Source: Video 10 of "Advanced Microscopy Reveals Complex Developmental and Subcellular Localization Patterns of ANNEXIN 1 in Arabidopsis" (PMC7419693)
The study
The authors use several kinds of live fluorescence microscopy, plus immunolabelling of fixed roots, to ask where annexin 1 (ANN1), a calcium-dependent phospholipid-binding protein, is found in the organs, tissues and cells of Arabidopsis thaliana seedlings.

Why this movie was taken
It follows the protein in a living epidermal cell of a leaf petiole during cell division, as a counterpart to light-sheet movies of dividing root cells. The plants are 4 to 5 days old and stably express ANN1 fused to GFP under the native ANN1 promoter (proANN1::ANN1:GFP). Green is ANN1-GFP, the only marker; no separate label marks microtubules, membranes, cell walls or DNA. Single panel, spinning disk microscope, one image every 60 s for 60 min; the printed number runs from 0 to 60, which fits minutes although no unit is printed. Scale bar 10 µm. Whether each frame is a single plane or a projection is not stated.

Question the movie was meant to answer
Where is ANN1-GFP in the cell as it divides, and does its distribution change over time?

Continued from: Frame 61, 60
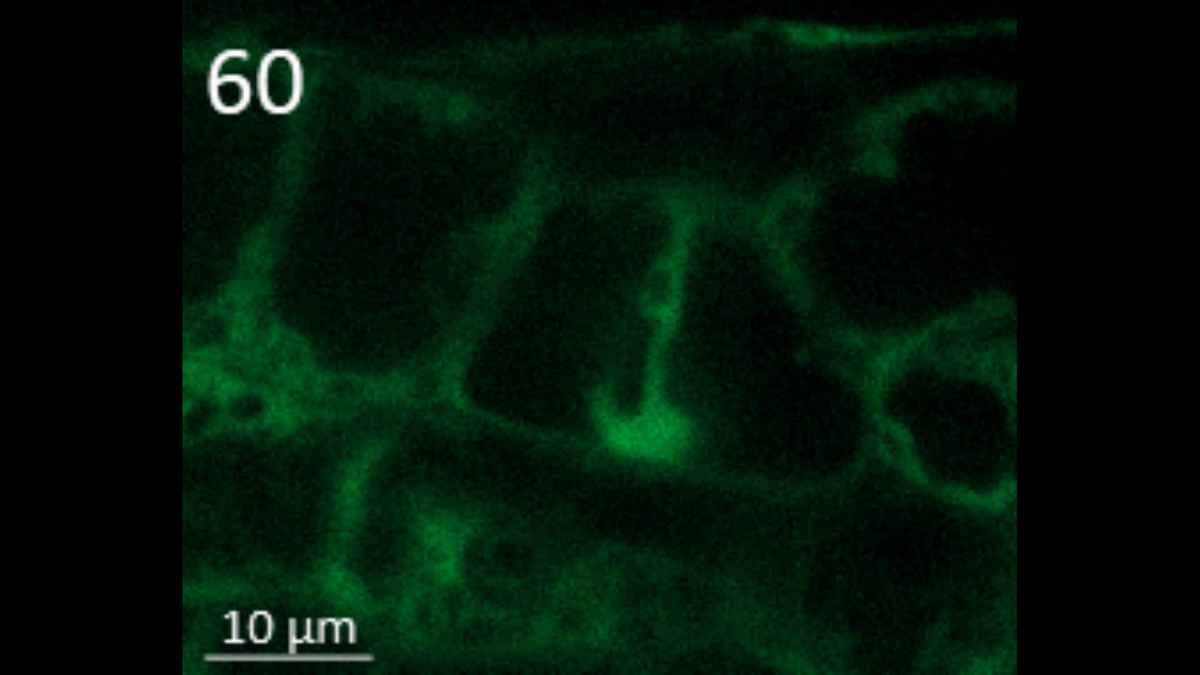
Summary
A vacuolate plant cell divides from a small island of cytoplasm, which carries the spindle and then the phragmoplast that builds a wall outward across the vacuole. This petiole cell was probably in metaphase from clock 0 to 12-13, with ANN1-GFP filling both half-spindles beside one annexin-poor chromosome band. The band split at about 14; the two sets were 4 µm apart at 15 and 7 µm at 19, indicating anaphase. From 24 to 27 an annexin-poor midline lay clearly between the separated sets, marking the probable young cell plate. The annexin-rich zone then grew laterally to about 12 µm by 35. Rounded compartments, probably daughter nuclei, appeared by 38-42, and the right one then shifted toward the inner wall. The zone spanned the cell by 50-51, its outer part already thinned to a stalk. By 60 a partition with thin annexin-containing cytoplasm separated the daughters, leaving a dense cap at the inner wall. Stages are inferred from annexin exclusion and shape, and wall fusion was not seen directly.

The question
The movie partly answers it. The distribution does change: ANN1-GFP is concentrated in the spindle region at 0-13, between the separating chromosomes at 15-19, on both sides of the midline at 24-27, across the expanding phragmoplast region at 35-51, and along the partition and inner cap at 60. Fainter cortical cytoplasm persists throughout. Chromosomes and early daughter nuclei contain little signal, and no sharp enrichment appears on the plate. What remains unresolved is whether annexin binds microtubules, vesicles or membranes, or simply follows dense cytoplasm. The study's immunolabelled root-cap cell, with microtubules marked, shows ANN1-GFP modestly enriched in the phragmoplast region but also present through the cytoplasm, and low at the plate line; that fits association without proving binding. Focus shifts and possible bleaching limit intensity comparisons, and this is one cell.

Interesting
First, cytokinesis looks polarized. The outer partition thins by 51, while dense cytoplasm remains at the inner wall at 60. The phragmoplast may finish on one side before the other; in wild-type Arabidopsis cotyledon epidermis it sometimes makes stable contact with one parental wall while its other edge is still advancing (PMC5443160). I am fairly confident of the asymmetry, less of its cause, because the right nucleus and its cytoplasm also move inward. Three-dimensional imaging with microtubule and plate markers would test it.

Second, the strands at clock 0 meet the cortex close to where the partition later ends, once the roughly 3 µm of tissue drift is allowed for. They may belong to a phragmosome marking the division site. Confidence is moderate, because they fade with focus; a division-site marker such as TANGLED and laser cutting of strands would help.

Third, annexin stays in the centre of the phragmoplast region at 35-43, whereas in Arabidopsis root cells phragmoplast microtubules clear from the centre as the disk becomes a ring (PMC11074315). It could mark vesicles, an unusually persistent disc, or cytoplasm. Confidence in any binding is low; compare with free GFP, a microtubule marker and calcium-binding mutants of ANN1.

